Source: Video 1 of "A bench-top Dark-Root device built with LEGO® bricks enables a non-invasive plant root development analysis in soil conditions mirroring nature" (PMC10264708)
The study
The authors build a black LEGO box holding a soil-filled, glass-fronted rhizobox, so that roots can be kept in the dark and imaged without disturbing them. They try it with several crops, soils and conditions.

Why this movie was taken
It is a root-tracking run with the spring barley (Hordeum vulgare) wild-type variety Golden Promise; a companion movie shows another variety, BCC93. The rhizobox (200 x 150 mm outside) leans at 60° and holds sieved Cocopeat mixed with activated charcoal, used to make roots stand out. A Raspberry Pi camera views the glass; an infrared LED cluster switches on for about 1 s per picture. There is no stain or fluorescent marker: grey level is reflected infrared light. Single view, one picture every 4 min, for a period of 230 h after sowing, at 14 °C/12 °C in a 12 h day/12 h night cycle. No clock or scale bar is visible in the supplied frames; the exact time of the first frame is uncertain.

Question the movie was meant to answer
Can the early root system of a barley grain be followed over time in dark soil, and how does its shape change?

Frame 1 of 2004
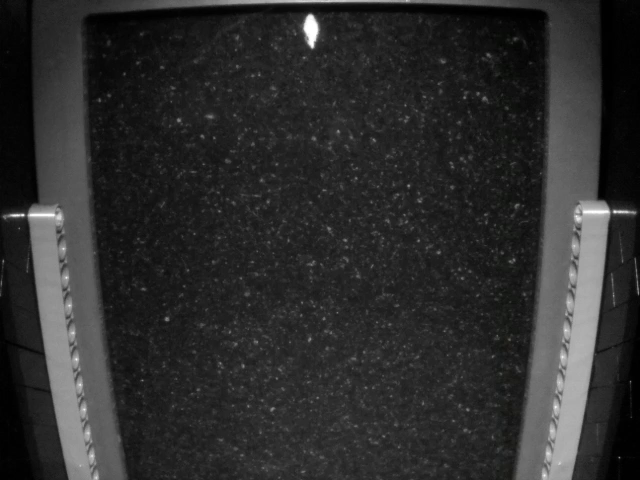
The system is a single barley grain, an embryo packed with its own food store, lying against the glass just below the top of dark, charcoal-blackened substrate. In barley generally, water uptake restarts embryo metabolism. Gibberellin from the embryo then prompts the aleurone to secrete α-amylase and other hydrolases, and the scutellum absorbs the sugars and amino acids released from the endosperm. These feed the first seminal roots, which break through the sheathing coleorhiza, usually several in quick succession. Each root lengthens by division in its tip meristem and expansion just behind it, while starch-filled columella cells in the cap sense gravity and redirect auxin to steer growth. The tilted box should use this gravitropism to press roots against the glass, and darkness spares them light-driven bending. The run asks when roots emerge, how fast and at what angles they extend, and whether branches follow.

At present the grain is still closed: it reflects infrared strongly as an intact spindle, with no root or shoot projecting from it. The substrate below holds only scattered pale flecks, probably coir fibres, with no continuous root. The embryo is therefore before visible germination, probably imbibing, though water uptake and enzyme activity cannot be seen here. The cool 14/12 °C regime should slow these steps.

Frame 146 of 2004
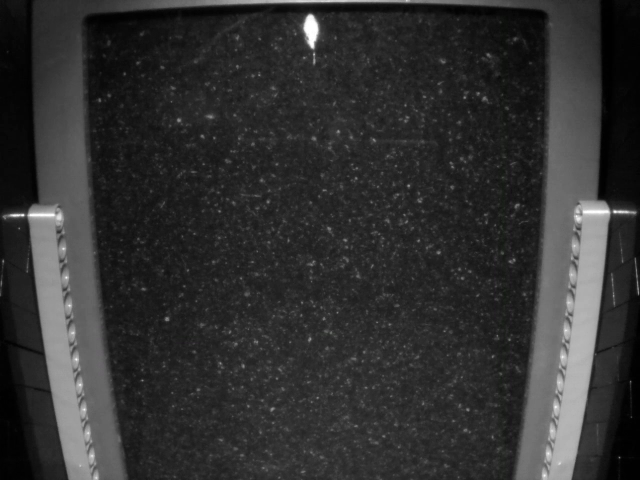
The embryo has germinated: its first seminal root, the primary root, has probably broken through the coleorhiza and is growing down between substrate and glass. The grain stays closed for about the first 5 h. A small speck then appears just below its lower end, about halfway through the interval, and draws out into a thin process that by now reaches roughly half a grain length below. Its progressive extension from one fixed point favours a root over a water streak or fibre. It also suggests that the embryo end was sown pointing down.

A lag followed by steady extension fits what is known in cereals: water uptake and metabolic restart come first, then cell expansion drives emergence, with tip division sustaining later growth. The root's near-vertical course is consistent with gravitropism, although a downward-facing embryo would give the same direction without bending. The root looks broken in places, probably where particles cover it. No second root or shoot is visible yet.

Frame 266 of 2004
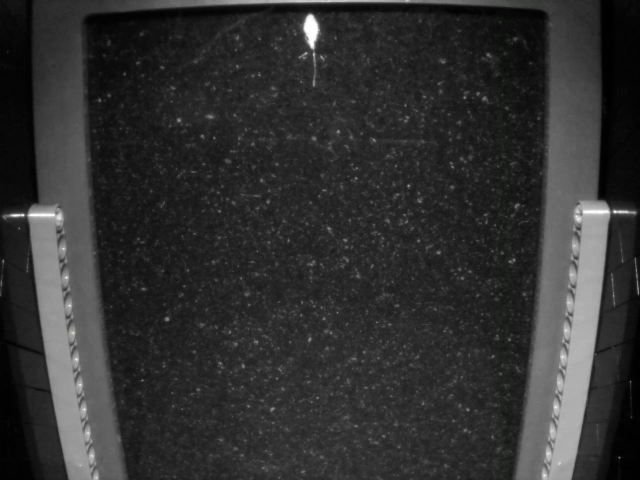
The barley is changing from a one-root seedling to a young seminal root system. The primary root keeps elongating at a steady pace of about 0.07 grain lengths per hour and now reaches about one grain length below the grain. This is consistent with sustained cell supply from the tip meristem and expansion behind it, probably still paid for by grain reserves.

Two short roots appear on either side of the primary's base, diverging outward and downward. The first shows just before the middle of the interval and its partner about 2 h later, so the pair is staggered rather than simultaneous. Their position beside the embryo and early timing make them seminal roots rather than laterals, which in cereals form later from pericycle in mature root tissue. Their links to the grain are partly hidden.

The wider angle suggests that gravity steers these roots less tightly than the near-vertical primary, perhaps through an auxin-dependent setpoint, though exit direction could also explain it. Spreading them would widen anchorage and water uptake. No shoot is visible yet.

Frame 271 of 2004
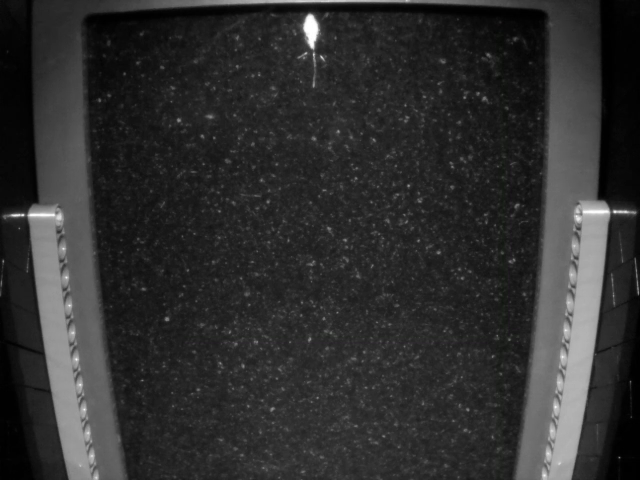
The three-root seedling shows almost no change over these 20 minutes, which is too short for its growth to stand out clearly. The primary root's tip is at most marginally lower, and the two flanking seminal roots keep the same outward, downward angles with no extension beyond the flicker between pictures. At the pace of the preceding hours, the primary would be expected to advance only a small fraction of a grain length in this time, so the near-stillness does not imply a pause. Cell division in the tips and expansion behind them probably continue below what this view can resolve.

All three roots stay in place beside the embryo from picture to picture, which supports reading the flanking pair as real seminal roots rather than drifting fibres. No further root, lateral branch or shoot has appeared.

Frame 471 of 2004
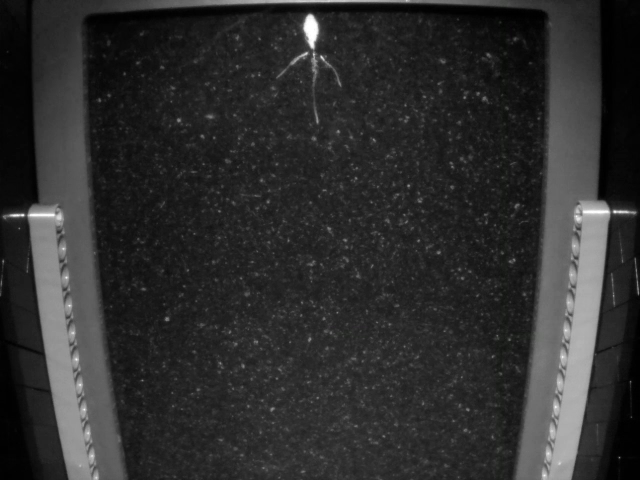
The seedling is now lengthening three clear seminal roots together over roughly 13 h, and their courses are separating. The primary root adds about one grain length, slightly faster late on, while the flanking pair extend steadily at a somewhat slower pace. Such parallel growth suggests that grain reserves still supply all three tips, although sugar transport is not visible.

Both flanking roots leave the embryo at shallow angles. One then curves steeply downward, whereas its partner settles at an oblique angle. Exit direction therefore cannot explain the whole arrangement: the new growth is reoriented, probably through gravity-sensing columella cells and unequal auxin-controlled elongation. Contact with substrate particles could also contribute.

The oblique root becomes thicker from its base outward, and this thickening ends in a fairly sharp front that advances to nearly half the root's length. That is probably a fourth seminal root growing out along its neighbour, although spreading root hairs could also broaden it. The older part of the primary becomes thicker and fuzzy while the part near the tip stays smooth, which does fit root hairs emerging from epidermal cells that have stopped elongating, though adhering particles could look similar. No clear lateral root or shoot is visible.

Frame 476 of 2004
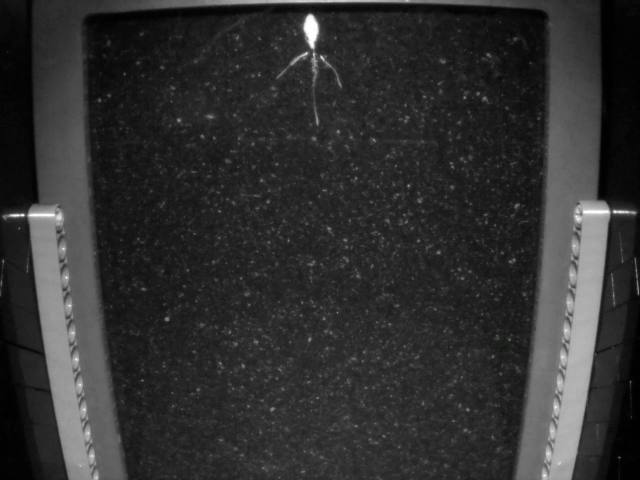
The seedling keeps its form over these 20 minutes. The primary root's tip is perhaps very slightly lower, about the small step its earlier pace predicts, and the flanking seminal roots show no measurable extension or new bending. This is too little time to detect a change in growth rate, so meristem division and cell expansion probably continue as before. The curved flanking root keeps its shape, as expected if bending is confined to the short elongating zone and mature tissue behind it no longer changes course.

Faint straight streaks reappear across the substrate away from the seedling, in the same place where they lay for about 10 h on the first day. They return at full length with no connection to the embryo, about 24 h after they first came on, so they are probably stray light on a daily cycle rather than new roots. No lateral root or shoot is visible.

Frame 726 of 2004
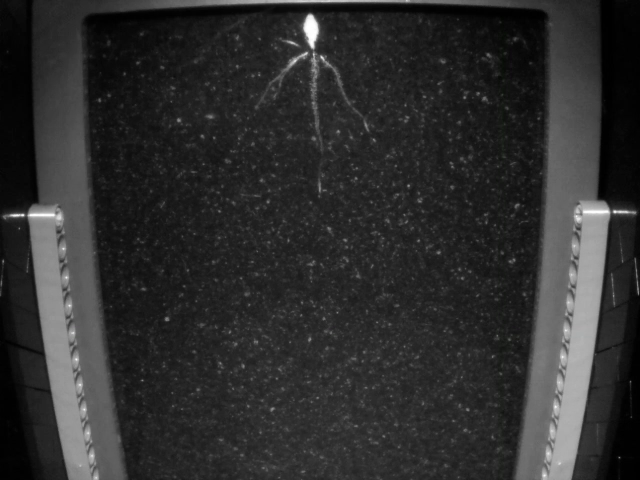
The seedling is adding roots while its existing ones explore faster. The primary root advances by about two grain lengths over 17 h, and its pace rises from about 0.08 to 0.12 grain lengths per hour; both flanking roots speed up by a similar factor early in the interval. A shared rise suggests a whole-seedling cause, such as fuller reserve supply or larger growth zones, though neither is visible. The primary's fuzzy zone follows the tip down, which strengthens the reading of root hairs forming as epidermal cells mature.

A finer strand with a bright tip leaves the oblique flanking root midway through and lengthens downward. Its front had been moving along that root from the embryo side, so it is probably the fourth seminal root parting from its neighbour rather than a lateral. Later a short process grows sideways and slightly upward from the embryo end. It is also probably a seminal root: in barley the coleoptile usually runs beneath the hull before emerging.

The oblique root's visible tip stalls and dims late on, probably because it grows behind the substrate rather than stopping. Its partner's steep course was not lasting: it swings outward, then turns down again, suggesting that particle contact temporarily deflects growth before gravitropism corrects it.

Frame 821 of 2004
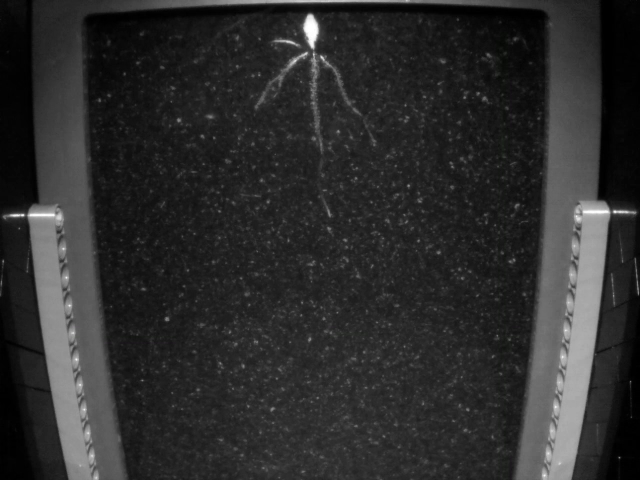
The primary root keeps elongating at roughly its earlier pace over about 6 h, adding some three-quarters of a grain length, but its newest growth slants away from vertical. Since it previously grew steeply downward, probably a particle or the glass is deflecting the tip. Part of the root behind the tip is dim, likely covered by substrate.

The process beside the embryo lengthens by about a third of a grain length and arches: it left slightly upward, and its newer end now levels out. Downward bending of new growth strengthens its identity as a late seminal root, because a coleoptile would be expected to turn upward. Its tip has probably begun redistributing auxin in response to gravity.

The steeper flanking root advances by nearly half a grain length, not far below its earlier pace, until its visible end stops about 1 h ago. Its oblique partner's faint outer end has already faded from view. Two tips lost one after the other suggests burial more than a general slowdown, though slowing cannot be excluded. Older root surfaces look fuzzier, consistent with maturing root hairs. No clear lateral or shoot is visible.

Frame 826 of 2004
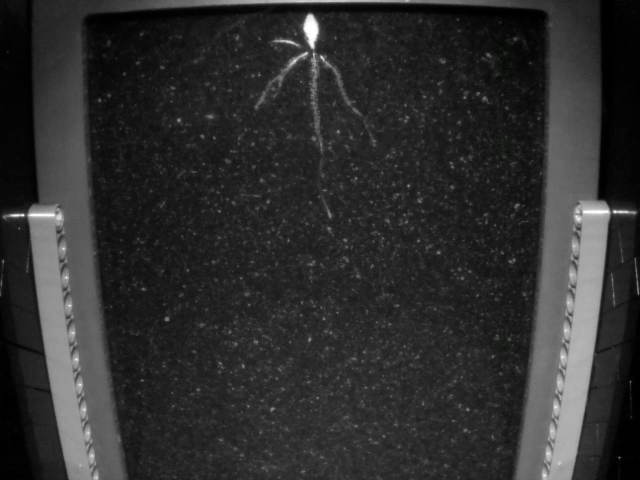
The root system holds its form over these 20 minutes, with no extension that stands clear of picture-to-picture flicker. The primary root's tip is at most marginally further along its slanted course. At its recent pace it should gain only a few hundredths of a grain length, so the near-stillness does not indicate a pause, and division in the tip and expansion behind it probably continue.

The late seminal root beside the embryo keeps its arched shape, and any gain at its tip is equally marginal. Gravitropic bending in cereal roots usually takes hours at such cool temperatures, so the lack of further downturn does not weaken its identity as a root. The steeper flanking root and its oblique partner also show no measurable advance. This interval is too short to tell whether their slow visible growth reflects true slowing or tips hidden in the substrate. No new root, lateral or shoot has appeared.

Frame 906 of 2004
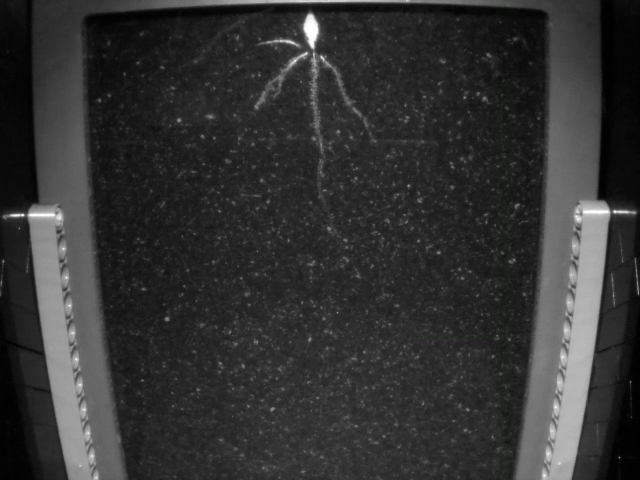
The late seminal root beside the embryo lengthens by about half a grain length over some 5 h, faster than before, and its newest part dips gently below horizontal. This continued downturn supports gravitropic bending confined to the elongating zone near the tip, and further argues against a coleoptile.

The primary root advances by a little over half a grain length on its slanted course. It grows steadily until the last hour, when its tip region dims and becomes hard to follow. It is probably growing behind substrate, though real slowing cannot be excluded. Behind it, the formerly smooth middle part becomes thicker and fuzzier, as expected if newly matured epidermal cells are producing root hairs.

The steeper flanking root and its oblique partner gain no visible length, yet their exposed surfaces also become fuzzier, so these tissues keep maturing. The straight line extending sideways from the steeper root's tip is the daily streak of stray light rather than a turn in the root. No lateral or shoot is clear.

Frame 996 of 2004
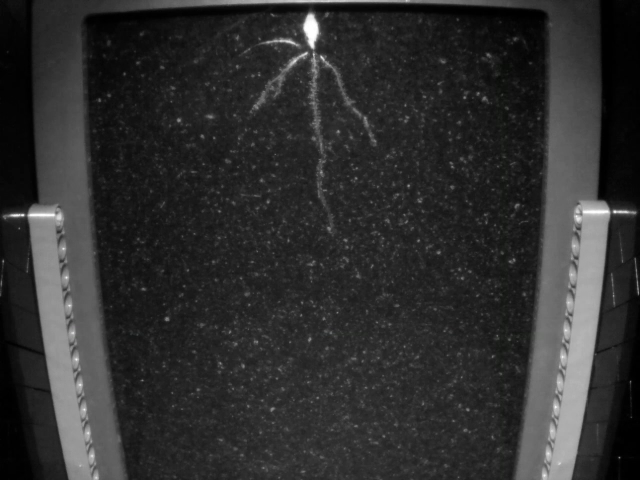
The late seminal root is now the clearest site of growth, gaining about half a grain length over roughly 6 h while its newest part steepens from nearly level to an oblique downward course. Its older arch keeps its shape, so gravitropic correction is still confined to the elongating tip.

The primary root's dim lower stretch gradually becomes brighter and thicker from top to bottom, but its visible end hardly passes a fleck it had already reached. This probably reflects root hairs emerging on tissue laid down earlier and reaching the glass, more than new extension. The steeper flanking root also thickens along its last stretch with very little gain, and its oblique partner creeps only slightly.

Hairs normally form behind the elongation zone. Fuzzy tissue at these visible ends therefore suggests that the true tips lie hidden in the substrate, although slowed roots can bear hairs close to the tip. The sideways streak has faded while the root stayed, confirming stray light. No lateral or shoot is clear.

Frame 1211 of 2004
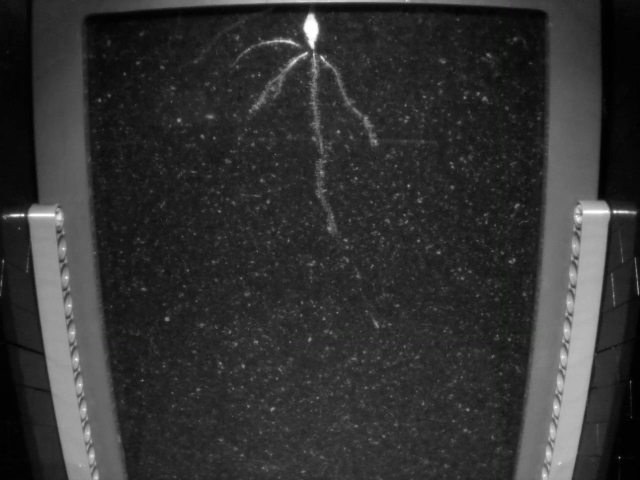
The primary root has probably kept growing while hidden, and its young tip is now visible again against the glass. A fine, smooth segment appears about midway through these roughly 14 h, beyond the fuzzy visible end and in line with the slanted course. It then moves on obliquely downward by nearly a grain length in about 7 h, close to the primary's earlier pace. This supports the hidden-tip reading and argues against real slowing, although the gap leaves the connection inferred. The hairless tip ahead of thickening older tissue fits root hairs forming only after elongation ends.

The late seminal root bends further, its newest part now steeply downward, while the older arch holds. Most of this happens early; its visible end then changes little, perhaps because it too enters the substrate. The two flanking roots gain almost no visible length. A faint arc beyond the late root is now somewhat clearer, but could be a partly buried root or a glass reflection. No lateral or shoot is clear.

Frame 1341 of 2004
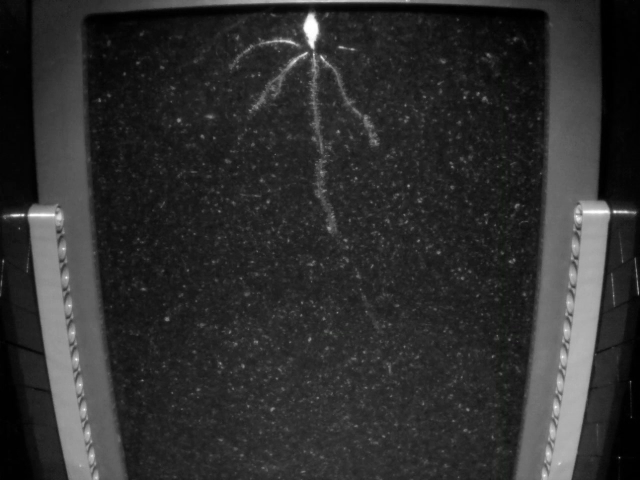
The seedling has probably started another late seminal root, on the opposite side of the embryo from the arched one. A small bright point appears there early in these roughly 9 h, then lengthens sideways into a smooth process about half a grain long that tilts slightly downward. Its progressive extension argues against a fibre, and its lack of upward bending against a coleoptile. The gap to the embryo is probably substrate over its base, so its origin is inferred.

The primary root's exposed tip moves on by about a quarter of a grain length, then disappears, and its young segment dims to a fine line. A short bright piece surfaces in the last 2 h and advances, its lower end now about 1.3 grain lengths beyond the tip's position at the start. That is close to, or slightly above, the advance its earlier pace predicts. The tip has therefore probably dipped behind substrate and resurfaced, although the hidden stretch leaves the link inferred.

The arched root's visible end hardly changes while its outer part brightens, and the flanking pair show no clear gain. The faint arc beyond it fades along with the sideways streak, making a reflection likelier than a buried root. No lateral or shoot is clear.

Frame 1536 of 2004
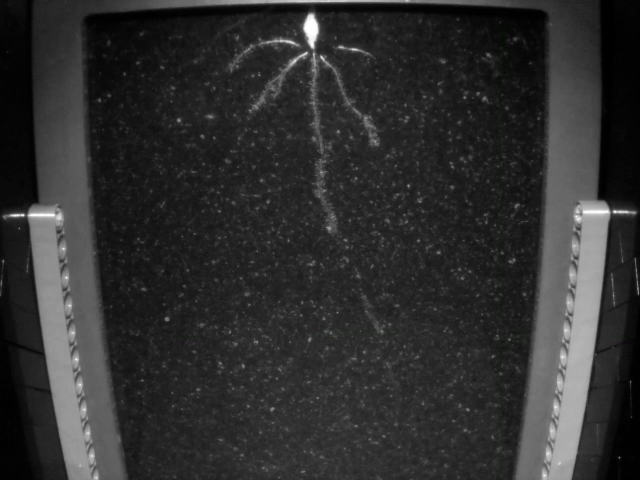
The primary root keeps elongating at the glass for most of these roughly 13 h. Its resurfaced bright tip travels steadily downward for about 11 h, gaining some 1.2 grain lengths at about 0.11 grain lengths per hour, close to its earlier pace. Its course bends from oblique toward vertical, as expected if gravitropism restores a downward direction after deflection, though particles could also guide it. The tip then disappears near the end, probably behind substrate again, and the tissue behind it has already dimmed. Higher up, the fine segment exposed earlier becomes brighter and thicker without lengthening, which fits root hairs emerging on tissue already laid down.

The newest late seminal root extends by a little over half a grain length, and its newest part bends downward while the older part keeps its nearly level course. As in the arched root opposite, this suggests gravitropic bending confined to the elongating tip, and makes a coleoptile still less likely. Its gain slows late on, through either slower growth or a tip dipping behind substrate.

The arched root becomes fuzzier along its outer part without clear extension, probably as its epidermis matures. The flanking pair barely change, so their tips are stalled or hidden. No lateral or shoot is clear.

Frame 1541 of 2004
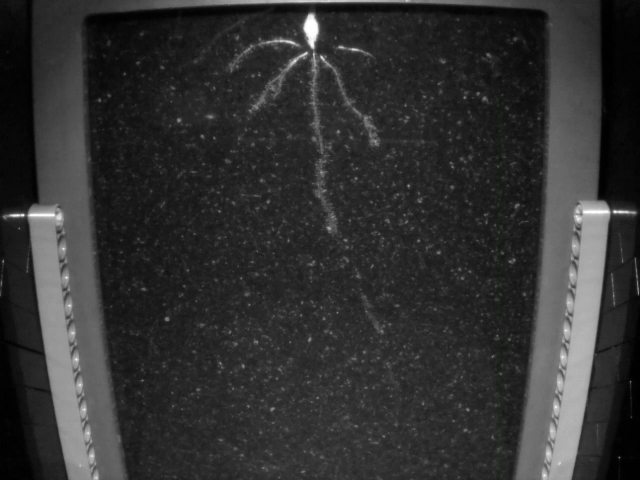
The root system holds its form over these 20 minutes: no root shows extension or bending that stands out from picture-to-picture flicker. The primary root's travelling tip is still out of sight, and its exposed fine segment is unchanged. The two late seminal roots keep their arched and gently drooping shapes, and the flanking pair end where they did before. Growth at the earlier pace would add only a few hundredths of a grain length in this time, so the stillness does not distinguish active tips from stalled ones, and tips hidden in substrate could be advancing unseen.

The faint arc beyond the arched root and the sideways streak beside the steeper flanking root reappear together. Both return at full length, far faster than cell expansion could build a root. This is the fifth such return, each about 24 h after the last, so the seedling is not the source. A daily light is likely, though its spells have lasted about 10 h rather than the stated 12 h day, and this leaves its origin unsure. No lateral or shoot is clear.

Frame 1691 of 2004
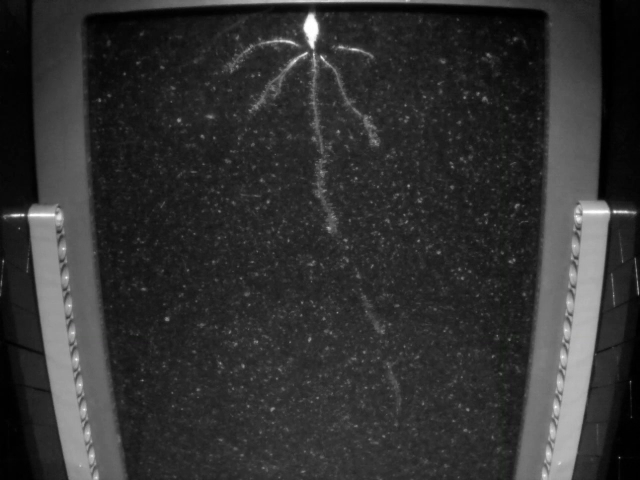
The primary root's lowest exposed tissue is maturing where its tip had already passed, rather than lengthening at the glass. Over roughly 10 h the dim stretch below the hidden gap fills in from top to bottom, forming a fine continuous segment about 1.4 grain lengths long. It ends where the moving tip was last seen, about 2.3 grain lengths below the segment exposed before it. The sequence repeats what happened higher up: a bright smooth tip passes, the tissue behind dims, and it brightens and broadens again some 13 to 16 h after passage. That lag fits root hairs emerging after cells stop elongating, although later contact with the glass could look similar. The match also strengthens the reading of the moving fleck as the primary's tip.

The tip itself is not visible in this interval. At its last measured pace it would now lie more than a grain length lower, so the fixed end of the segment says little about whether growth continues.

The arched root's outer part looks fuzzier with little clear extension; the opposite late root and the flanking pair barely change. The sideways streak vanishes after about 10 h, again favouring stray light. No lateral or shoot is clear.

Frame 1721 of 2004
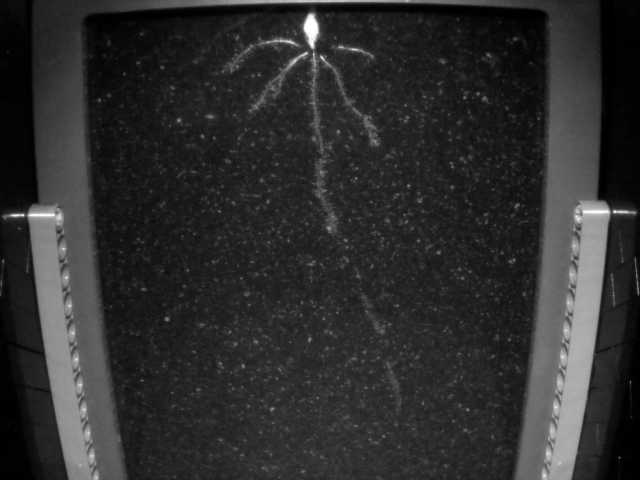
The root system shows no resolvable extension over these 2 h. The primary root's lowest exposed segment keeps its length and its oblique-to-vertical curve, while its lower part perhaps brightens slightly, as continued root hair growth would do. Its end is mature tissue that the tip passed well over half a day ago, so its fixed position does not report on current growth. At its last measured pace the unseen tip would gain about a quarter of a grain length in this time, somewhere lower in the substrate. Whether it does so, or has slowed, cannot be told here.

The arched root, the opposite late seminal root and the flanking pair also keep their lengths and shapes. Their mature parts should hold their course, since bending is confined to elongating tissue, but their tips could be either hidden or slowed. No lateral or shoot is clear.

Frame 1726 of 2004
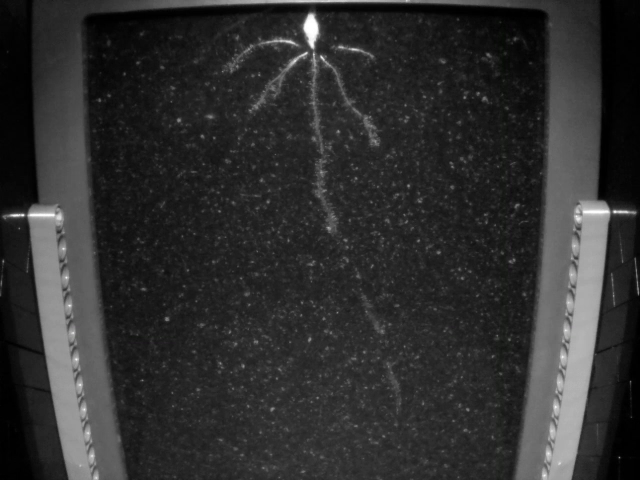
The seedling's root system shows no resolvable growth or bending over these 20 minutes. The primary root's lowest exposed segment ends at the same faint point and keeps its oblique-to-vertical curve, while the arched root, the opposite late seminal root and the flanking pair hold their lengths and courses.

At the primary's earlier pace, its tip would gain only a few hundredths of a grain length in this time. The stillness therefore adds little to the preceding 2 h and cannot separate a tip buried behind substrate from one that has slowed. Meristem division and cell expansion may well continue in either case.

The root hair zones on the older surfaces also look unchanged. The slight differences in brightness affect the substrate and box as well as the roots, so they reflect illumination rather than tissue maturation. No lateral root or shoot is clear.

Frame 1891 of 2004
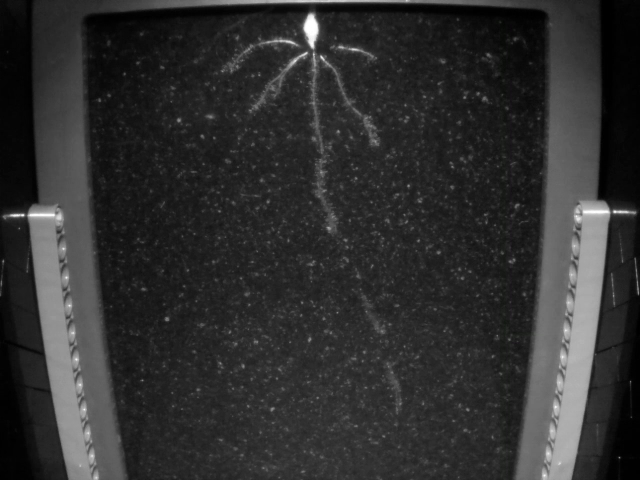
The primary root's lowest exposed tissue is maturing rather than lengthening at the glass. Over these 11 h its fine segment gradually becomes brighter and slightly broader with fuzzier edges, most clearly in its lower third, while its visible end stays fixed. This repeats the pattern higher up: epidermal cells that have stopped expanding probably put out root hairs, enlarging the absorbing surface, although better contact with the glass could look similar.

The growing tip disappeared from this end well before the interval began. At its earlier pace of about 0.11 grain lengths per hour it would have passed below the imaged area early in these 11 h. The lack of visible advance therefore tells little: a tip that kept growing out of sight would look the same as one that slowed as grain reserves dwindled. Burial without resurfacing is plausible, because this root has already been hidden and reappeared twice.

The arched root and the opposite late seminal root keep their courses, with at most a little more fuzz at their visible ends, and the flanking pair do not change. No lateral or shoot is clear, and the visible system remains unbranched seminal roots.

